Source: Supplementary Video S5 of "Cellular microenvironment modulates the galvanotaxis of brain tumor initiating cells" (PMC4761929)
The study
The authors culture patient-derived human glioblastoma cells in a microfabricated chip, apply a direct-current electric field, track single cells by time-lapse, and test how inhibitors of cytoskeletal and signalling molecules affect motility and directedness.

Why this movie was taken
It is part of the inhibitor series on a flat surface. GBM612 cells (proneural subtype) sit on a poly-L-ornithine/laminin coating and were treated with U0126 (label +U0126; 10 µM in the paper, used to inhibit Erk1/2) for at least three hours before the experiment. Single greyscale transmitted-light panel, apparently phase contrast; no fluorescent marker. The field is 1 V/cm; the printed arrow points from the anode (+, right) to the cathode (-, left). The clock runs from 00:00 to 06:00; it is labelled MM:HH but most likely means hours:minutes, so 73 frames about 5 min apart over 6 h. Scale bar 100 µm.

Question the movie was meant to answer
How do cells treated with the Erk1/2 inhibitor move, orient and change shape in the electric field, and is there any directional preference?

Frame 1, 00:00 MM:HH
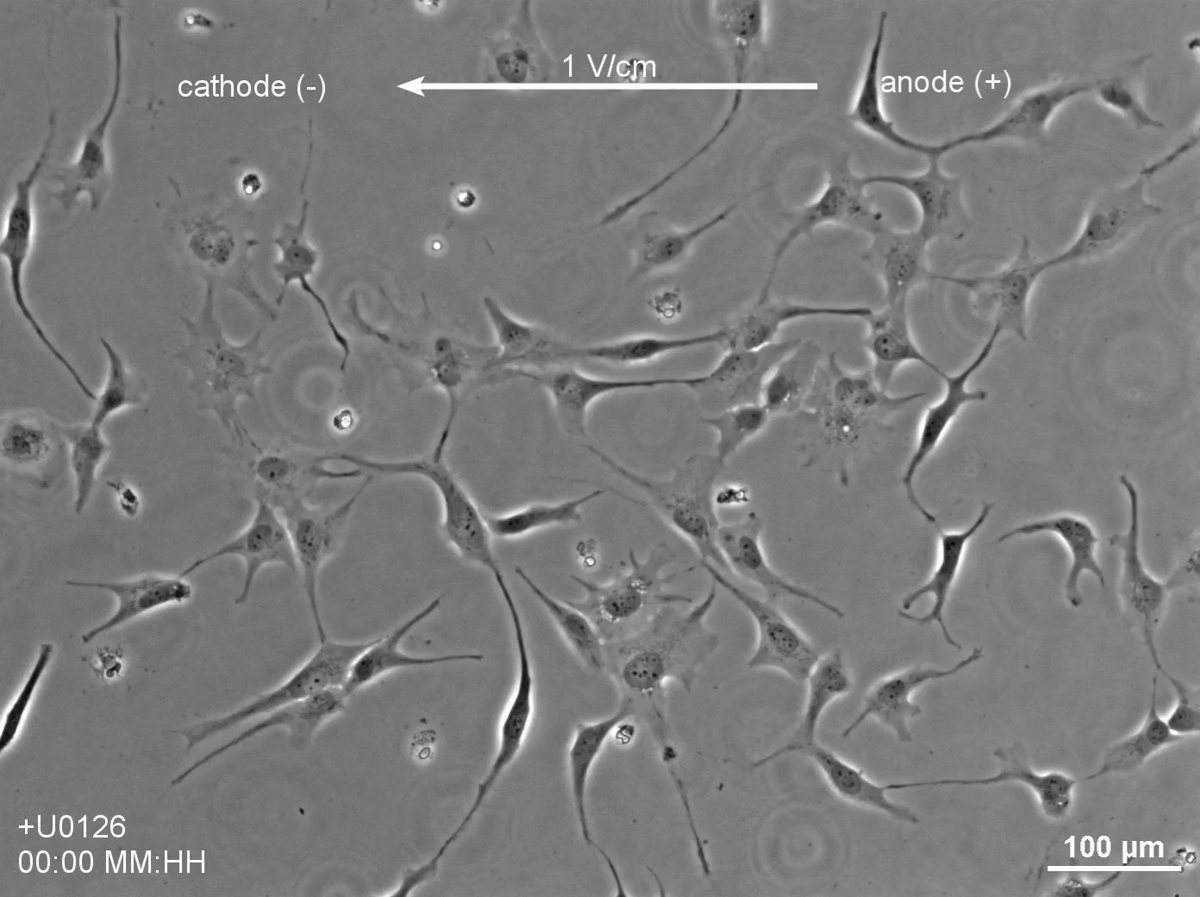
These glioblastoma cells are adherent migrators: integrins grip the laminin coating, actin polymerization pushes out protrusions, and actomyosin contraction brings the cell body and rear along behind. In other cell types, a direct-current field is thought to bias this cycle by redistributing charged membrane proteins or altering ion flux, so that one side protrudes more. Erk1/2 can carry such cues to adhesion turnover and protrusion. U0126 blocks MEK1/2, the kinases that activate Erk, so the experiment asks whether cells with that pathway suppressed still move, and whether they still choose an electrode.

At the start, the population is well attached and morphologically mixed. Many cells are spindle-shaped or bipolar, with processes that can exceed 100 µm, while others are multipolar or broadly flattened with spiky margins, as in the central close-up, where nuclei with dark nucleoli are clear. Several cells touch through their processes, which could hinder or guide their movement. A few small, bright, refractile bodies are probably dead cells or debris.

Long axes point in many directions, so there is no obvious common alignment with the field. A single frame cannot show migration direction, and without untreated cells these shapes cannot be attributed to the drug.

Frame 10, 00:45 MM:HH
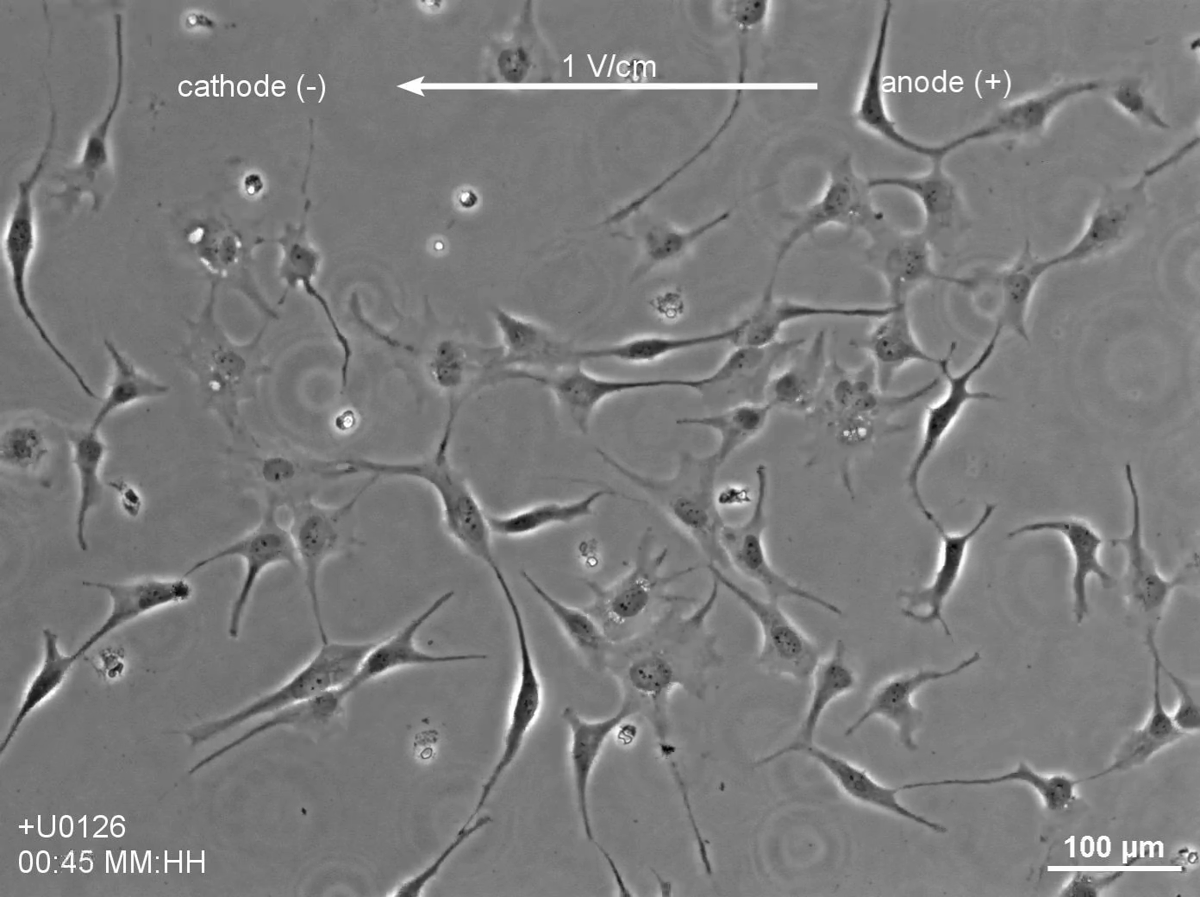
Over these 45 minutes the treated cells keep remodelling their protrusions, but few cell bodies move far, so suppressing MEK-Erk signalling has not frozen the cytoskeleton. Actin-driven extension is probably continuing at selected tips. New or longer processes point in different directions: one cell near the cathode side grows a side arm toward the anode, a central cell reaches toward the cathode, and several neighbours extend across the field.

The clearest mover is the spindle cell at the lower cathode-side edge. Its body advances into view, partly toward the anode, while its narrow front broadens and forks; one branch then meets a process that its neighbour was extending. That encounter could be steering both cells, so this is weak evidence for electrode choice.

A few flattened, spiky cells accumulate phase-bright vesicles, possibly macropinosomes or swollen endosomes; stress is another possibility. As a population, the cells show no clear directional preference yet.

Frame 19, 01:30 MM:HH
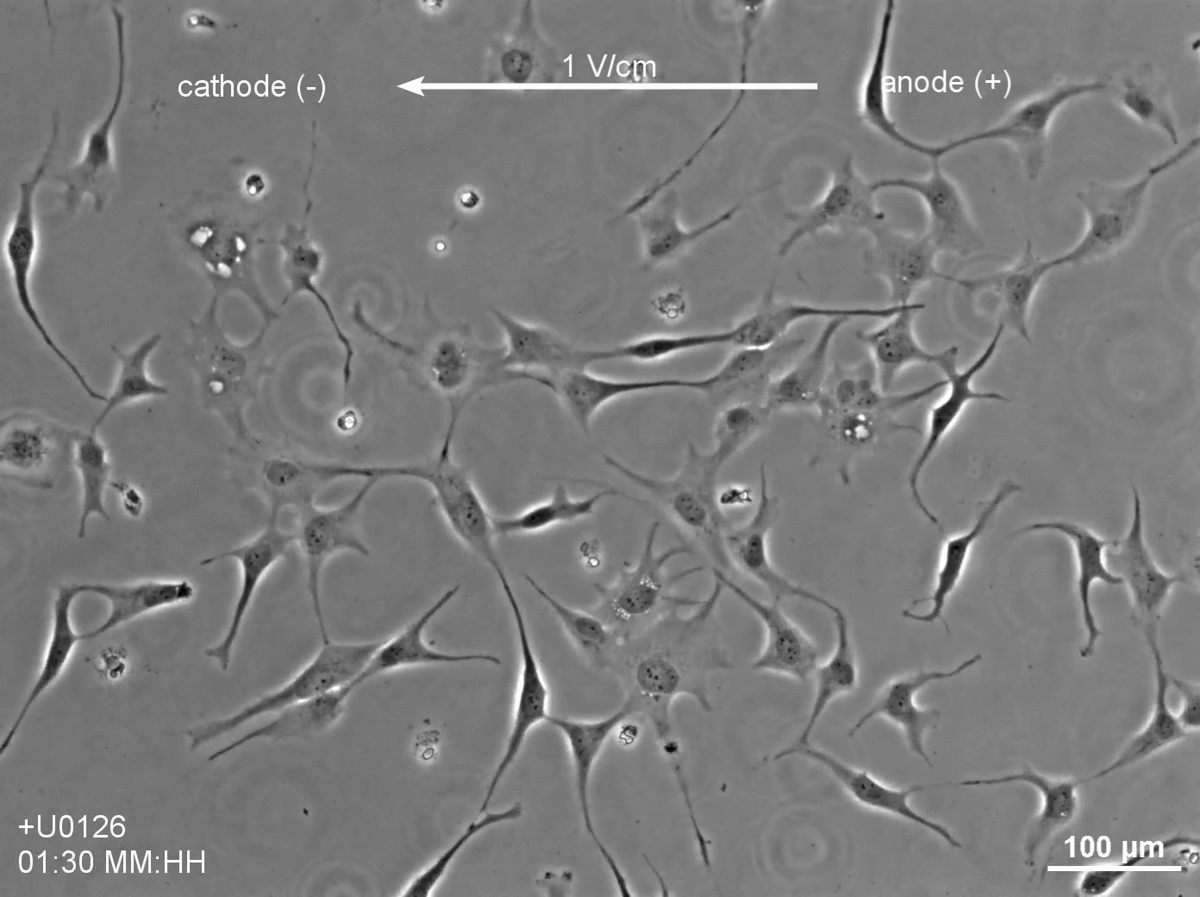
Protrusion and retraction are turning over faster than most cell bodies travel, so these treated cells are still sampling the laminin while largely anchored. A central cell quickly withdraws its cathode-facing process and becomes compact, and a cell near the anode-side lower edge shortens a long cathode-facing process. Local actin loss and adhesion release under myosin tension would explain both.

Extensions that advance are often angled toward the anode: a second spindle cell, entering across the lower edge, pushes its front about 25 µm further, and a short cell on the anode side swings its upper tip that way after losing contact with its neighbour. The spindle cell that entered earlier at the cathode-side edge keeps carrying its body forward by roughly 25 µm, mostly across the field. Others still grow across the field or toward the cathode, so any anodal bias is tentative.

Contact is a competing cue, as three pairs of neighbours touch through new or lengthened processes while other links break. In two vacuolated cells, the phase-bright compartments are larger, perhaps through vesicle fusion.

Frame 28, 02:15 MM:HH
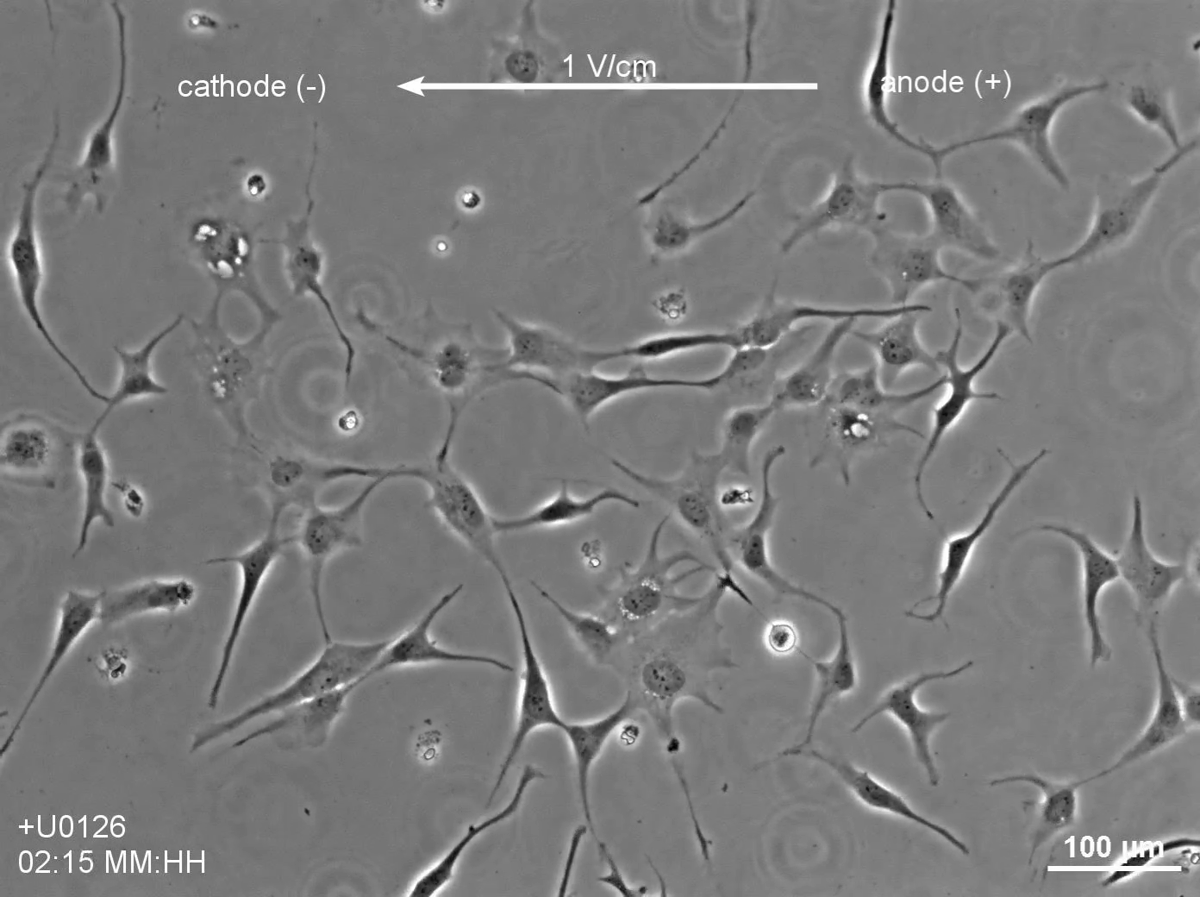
One central cell abruptly leaves the migratory state, most likely to divide. Its nucleoli fade as it compacts into a teardrop by about 01:50, and by 02:00 it is a smooth, bright sphere with a dark central clump, probably condensed chromosomes. A thin tether still reaches its neighbour, and part of its old process pinches off as a dark remnant joined to the sphere only by a thread. Such rounding fits adhesion disassembly with cortical actomyosin tension and swelling at mitotic entry. No blebs appear, but there are no daughters yet, so detachment or early death remains possible.

The migrating cells now make a stronger case for an anodal bias. The lower-edge spindle cell's front gains roughly 30 µm, obliquely toward the anode, and similar angled extensions grow from the thin central cell, a slender anode-side cell and a small cathode-side cell. Near the anode-side lower edge, a cathode-facing process shortens further. Protrusion and retraction thus seem polarized even with MEK suppressed, though most bodies barely move and some arms still grow across the field.

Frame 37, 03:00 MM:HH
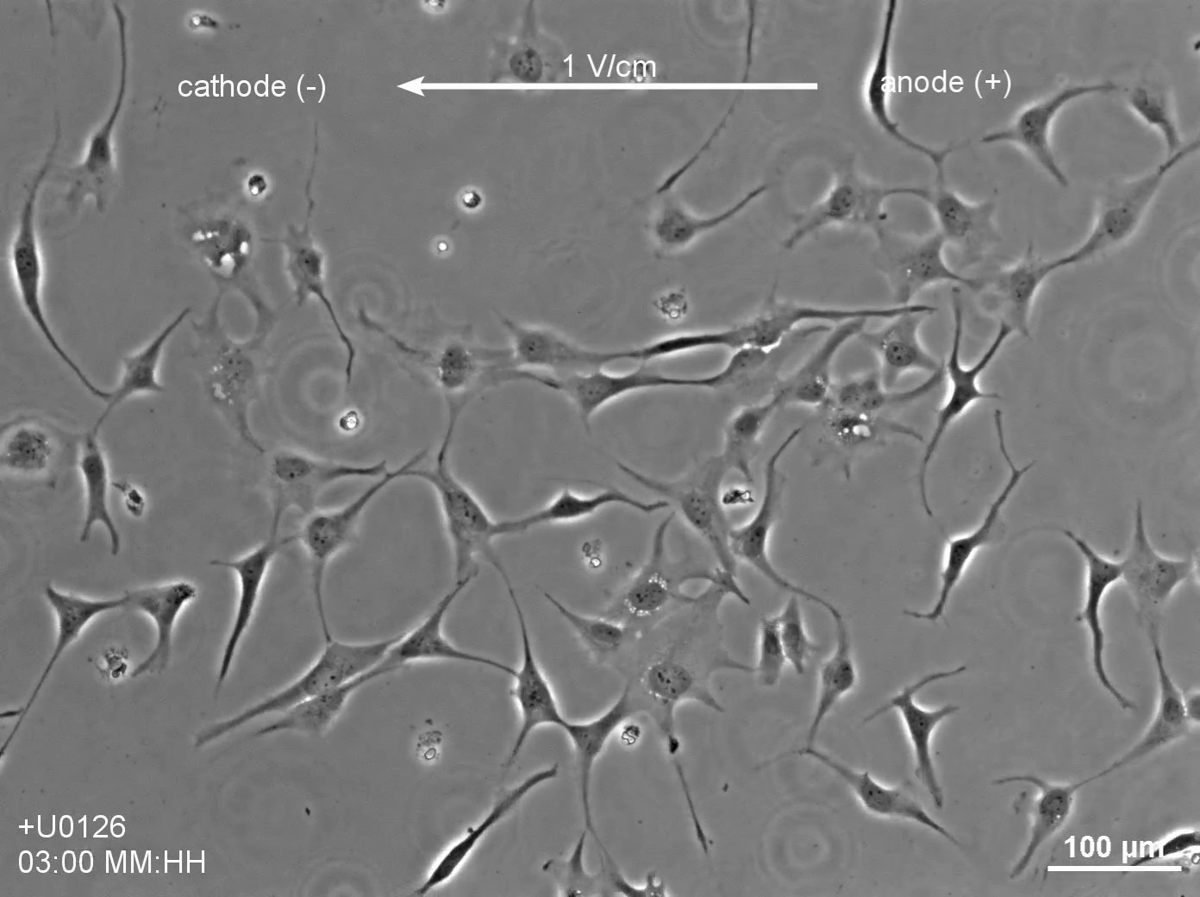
The compacted central cell was in mitosis: it stays round until it splits into two lobes by 02:40, roughly 40 minutes after rounding. The lobes lie side by side along the field axis, at a steep angle to the line of the old process, their surfaces bleb briefly around 02:45, and by 03:00 two daughters have flattened and elongated across the field. An actomyosin ring probably pinched them apart before integrin adhesion and actin protrusion resumed, so suppressing MEK has not stopped a cell already near mitosis from dividing. The pinched-off piece of the mother's process is not reclaimed: the thread to the nearer daughter is lost, and the piece stays on the laminin among a neighbour's processes, probably as an anucleate fragment.

Elsewhere the anodal bias persists. The thin central cell pushes its front about 20 µm that way, its body following partway, and two anode-side cells withdraw cathode-facing processes, one releasing its neighbour. A slender anode-side cell is an exception, retracting its anodal tip while a branch grows across the field.

The bright vesicles have shrunk in two vacuolated cells, so this vacuolation is dynamic, perhaps through recycling, rather than steadily progressive.

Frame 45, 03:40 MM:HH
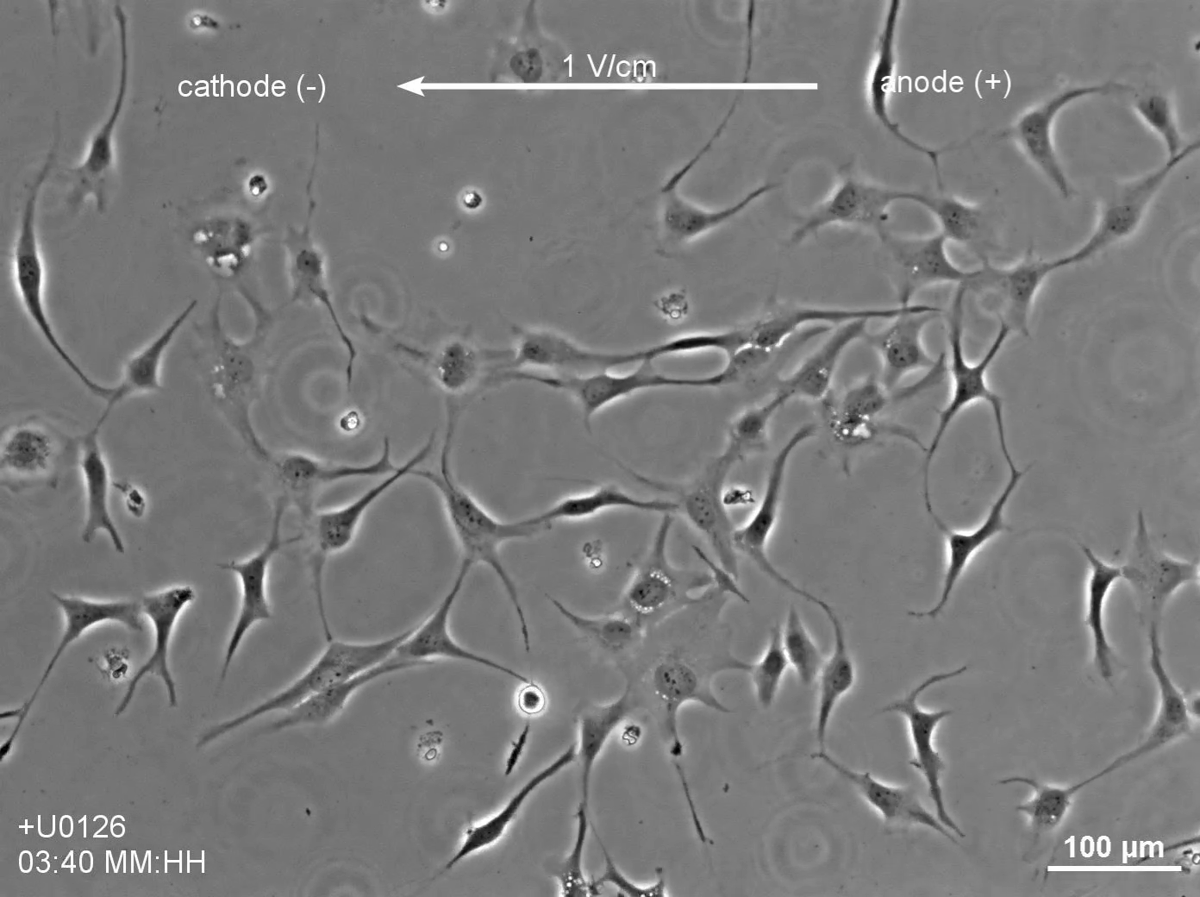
A second cell, in the lower centre, has left the migratory state, probably to enter mitosis. By 03:15 it has narrowed, its arm to the anode-side neighbour thins to a thread by about 03:25 and is then lost, and by that time the body is a bright sphere. Cortical tension and adhesion loss would explain this speed. Two of its processes, lying across the field on opposite sides of the body, stay on the laminin and bead while their links to the body thin almost to nothing, so part of its attachment is kept in place rather than reeled in. There is no blebbing, but no cleavage either, so early death remains possible. The earlier daughters stay spread, separate slightly and still lie across the field.

The spindle cell at the lower edge moves its body as well as its front, each by roughly 20–25 µm obliquely toward the anode, until its front meets the rounded cell's former neighbour. Several cathode-side cells shift or extend 10–15 µm anodally. One cell near the anode withdraws its cathode-facing arm, but two others link into a loop, one partly through a new cathode-facing arm, so contact still competes with the field.

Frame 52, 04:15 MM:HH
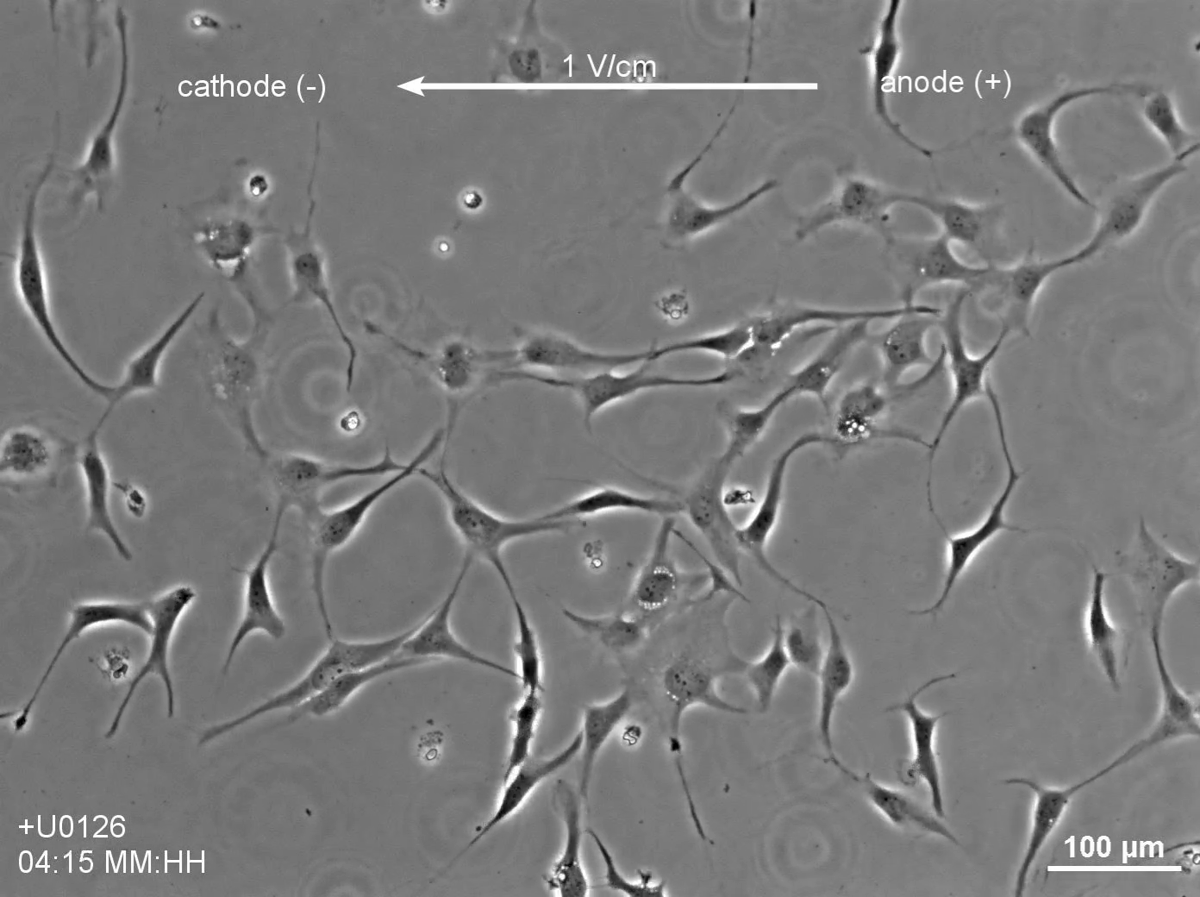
The second rounded cell was also in mitosis. After about 35 minutes as a sphere it has two lobes by 04:00, and by 04:10 both daughters are elongated. They part across the field, along the line joining the two processes the mother had left on the laminin. One daughter flows into the process reaching toward the central cell, the other along the beaded strand on the opposite side, so both old attachments are reused. Residual adhesions probably guided this division axis and rapid respreading; in other cells, retraction fibres orient the spindle and guide daughters back into the mother's footprint, and they do so under MEK inhibition [PMC7614879]. The guidance is not general here, since the first pair split at a steep angle to its old process and left a piece of it behind. In this cell, adhesion memory seems to outweigh the field during re-entry into migration.

The lower-edge spindle cell's body travels roughly 30 µm obliquely toward the anode, catching up with its anchored front as its rear follows, as expected for actomyosin-driven translocation. Near the anode, one cell extends its tip anodally by about 20 µm, while a slender cell withdraws its cathode-facing arm. Another instead sends a long process across the field. The anodal bias therefore persists, but unevenly.

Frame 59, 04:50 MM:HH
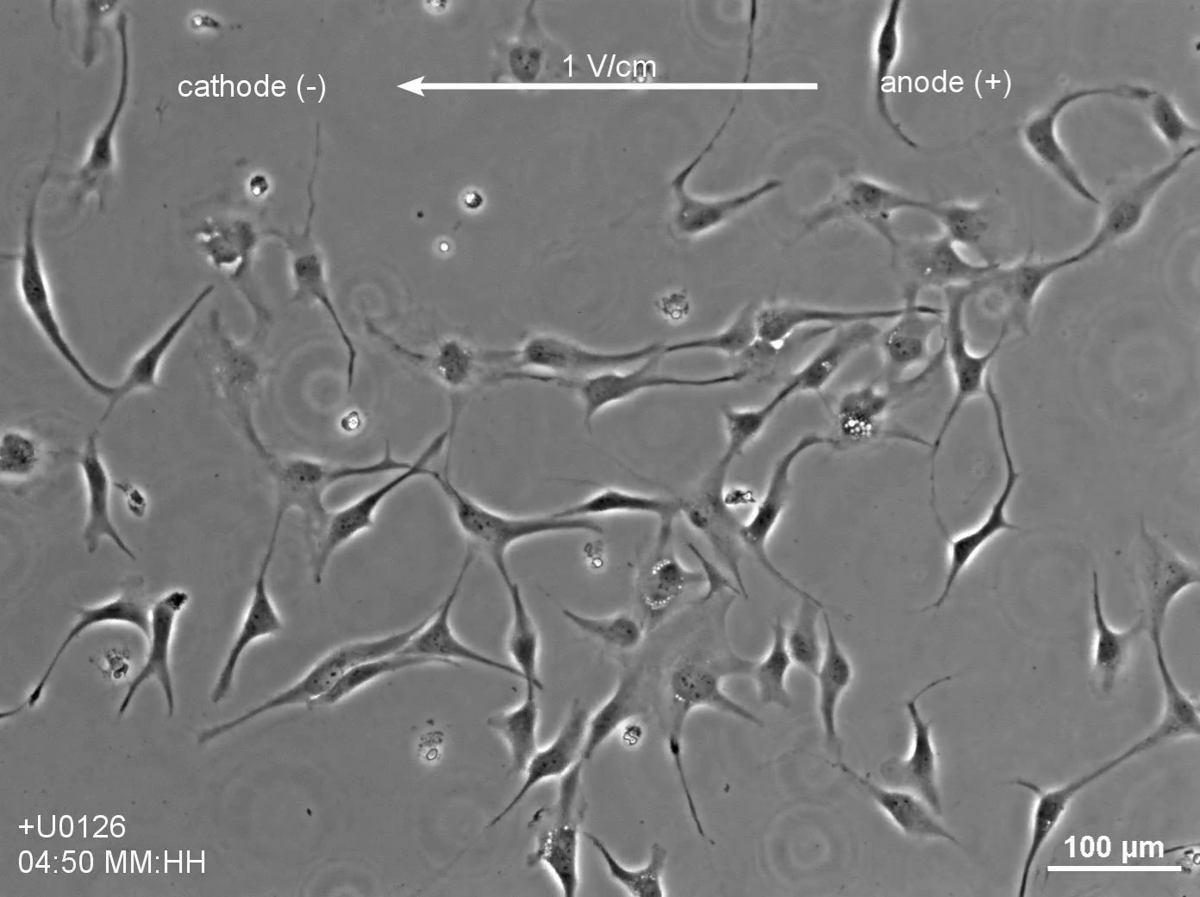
The second pair of daughters is rebuilding the spread, migratory form, but the field has not yet imposed a shared direction on them. The upper one stays spindle-shaped along its old process, while the lower flattens from a refractile rod and grows a short, broad protrusion toward the cathode. Renewed integrin adhesion and actin-driven spreading would explain this; adhesion memory still seems to hold their axes.

The spindle cell beside them remains the strongest anodal migrator. Its body advances roughly 35 µm obliquely that way and its trailing process follows, so traction at the front and release at the rear are coupled even with MEK suppressed. Near the cathode, another cell's cathode-facing process thins while its dark swelling is drawn toward the body. On the anode side, a slender cell grows a new anodal side protrusion.

Other moves do not fit the bias: one cell extends a tip across the field and slightly cathodally, and a central cell releases its neighbour, then retracts that cross-field process about 40 µm.

